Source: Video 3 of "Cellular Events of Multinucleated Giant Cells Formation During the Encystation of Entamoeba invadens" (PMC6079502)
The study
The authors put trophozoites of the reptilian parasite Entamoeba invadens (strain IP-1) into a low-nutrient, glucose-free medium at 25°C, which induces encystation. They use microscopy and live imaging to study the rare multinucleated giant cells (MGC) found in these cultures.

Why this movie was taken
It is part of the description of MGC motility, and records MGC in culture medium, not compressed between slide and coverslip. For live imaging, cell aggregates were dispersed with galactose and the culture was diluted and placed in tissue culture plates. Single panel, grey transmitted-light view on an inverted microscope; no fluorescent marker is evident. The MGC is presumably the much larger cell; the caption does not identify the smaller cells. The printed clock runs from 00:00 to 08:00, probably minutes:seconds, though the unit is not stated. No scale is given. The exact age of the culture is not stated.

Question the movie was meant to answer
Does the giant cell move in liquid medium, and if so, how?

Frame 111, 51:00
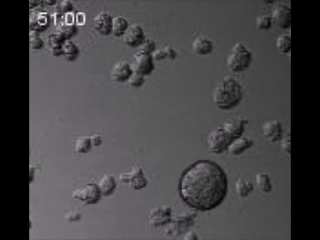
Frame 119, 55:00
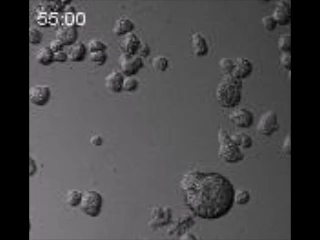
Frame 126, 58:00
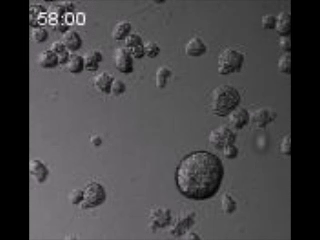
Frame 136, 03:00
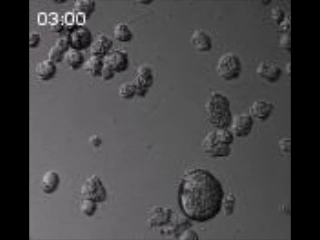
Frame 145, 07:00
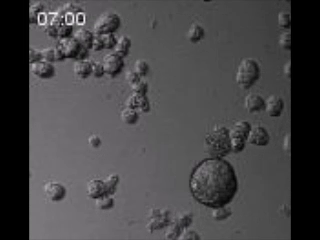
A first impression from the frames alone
The giant's net travel stops while its shape cycles continue, at about the time the small-cell traffic thins. From about 17:00 to 51:00 the giant gains roughly three diameters of net displacement. From 51:00 to 08:00 it still bulges, reverses and re-rounds (55:00, 56:00, 58:00, 03:00, 05:00) but gains almost no ground. Over the same late period fewer small cells seem to run along the shared heading, and more stay in clusters. This suggests two separable components: an intrinsic protrusion cycle with no net direction, and a bias that fades. The bias could be flow, a chemical cue or changing adhesion as galactose is diluted. The giant may instead have been stopped by the ragged pair or by neighbours. The coincidence in time is an eye estimate and does not show cause.

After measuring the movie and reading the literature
Giant amoeba stops travelling but keeps changing shape
In one movie, one giant amoeba crossed three body widths in 34 minutes, then spent 17 minutes bulging and jittering on the spot while fewer small amoebae moved around it; uneven random wandering is the likeliest account, and nothing measured shows that an outside push faded.

Limits first. This is one giant, one halt and one movie. The cause cannot be tested: none of five other movies opened shows a loose giant for long, and there is no free tracer.

What is seen. The movie holds 69 distinct images, one per clock step. I traced the rim in all 69. The giant gains 149 px, 3.1 diameters, from 17 to 51 min, and 8 px from 51 to 68. Steps (9.9 and 8.4 px/min) and contour change (0.125 and 0.108) do not differ detectably (both p 0.48), though a fall of up to 30% in shape change is possible and shape change declines slowly over the whole record (p 0.02). Dropping seven images with cut-off bulges leaves the comparison unchanged. Mobile small cells fall from 6.8 to 4.2 per step, change point min 49-50. Part of this is fewer detected cells, and area turnover changes at min 58, so the coincidence depends on the measure. A shared heading is hardly present.

What it means. Deformation without net travel is shown. A fading outside bias is not. Two of four equal windows, the first and the last, have little net gain, and in the first the small cells were most mobile. Over the whole record the giant's net travel follows the mobile count only loosely (rho 0.23-0.39, shift P 0.03-0.14); without the first 17 min it is 0.61-0.72, a post hoc choice. Flow is unlikely: far cells do not share the giant's steps, although 10% of them injected was detected. Cells at the rim do move with it. The ragged pair is a weak rival; the giant advanced beside it, left and returned.

Uneven random walking is the likeliest account. Step directions are uncorrelated, no single velocity change point is found (p 0.92), and equally compact spells occur in 27% of shuffled tracks. Against this, a run-then-stop contrast this large is rare under both random models (1-2%), in a test designed after seeing the track. Brief internal polarity stays open.

The paper. It reports slow random movement in medium, directness 0.26 ± 0.10, with a tangled track; mine is 0.23. I opened Figures 1 and 3 and the supplement; none shows a halt. The review describes random floating; Dictyostelium swims and Naegleria pauses in related ways. New here is only the time course of one cell.

Verdict: correct observation, probably ordinary explanation, low interest.

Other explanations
1. Bulk flow that fades: about 3%. Cells 60-300 px away do not share the giant's steps (vector correlation 0.01); adding 10% of its steps to them is detected (0.36). Their mean movement along its heading was 0.57 px/min against 4.37 for the giant, and stayed 0.55 late. Against this exclusion: cells within 45 px do move with it (0.62), part of which may be bulges counted as cells, and cells stuck to the plate would not show flow.
2. Chemical cue or changing adhesion shared with small cells: about 15%. For: mobile cells drop at min 49-50. In sliding windows the giant's net travel follows the mobile count at rho 0.23-0.39, shift P 0.14, 0.12, 0.10 and 0.03 for 8, 10, 12 and 17 min; leaving out the first 17 min it is 0.61-0.72, a post hoc choice with no P value. Against: in 0-17 min small cells were most mobile while the giant gained little; no clear shared heading.
3. Held by the ragged pair or neighbours: about 12%. For: measured gap 2-4 px in min 44-55 (2 px is the floor of the measure) and a compact late track. Against: it gained about 39 px beside the pair (44-51), left it by up to 22 px at min 59 and came back; crowding at the rim does not predict step length (rho -0.14, p 0.26).
4. Tracking or stage artefact: about 5%.

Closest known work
Nearest: PMC6079502 (source, opened): same cells, random slow motion in medium. Left as new: the time course of one giant (run, then halt with unchanged stepping) and the drop in mobile small cells.
PMC10543420 (review, opened): giants do not adhere and move or float randomly and slowly; no time course in the passages read. PMC3212573 (opened): suspended Dictyostelium keep a pseudopod cycle and swim, fitted as a persistent random walk (P 1.3 min); no run-then-halt in the passages read. PMC10646312 (Naegleria, opened): cells stop and randomise orientation when dumbbell-shaped; there shape change stalls at the stop, here it goes on. PMC7850500 and PMC2729374: abstracts only.

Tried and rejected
Texture segmentation of the giant (merged it with neighbours), replaced by rim tracing. A minute-by-minute correlation with cells within 80 px (rho 0.51) looked like flow but came only from cells near the rim and vanished beyond 42 px. Single change-point search found nothing (p 0.92). Tests of the late window alone (P 0.02-0.035) were set aside because the window was chosen by eye. Whole-record coupling of net travel to the mobile count, or to shape change (shift P 0.24-0.49), was not established.

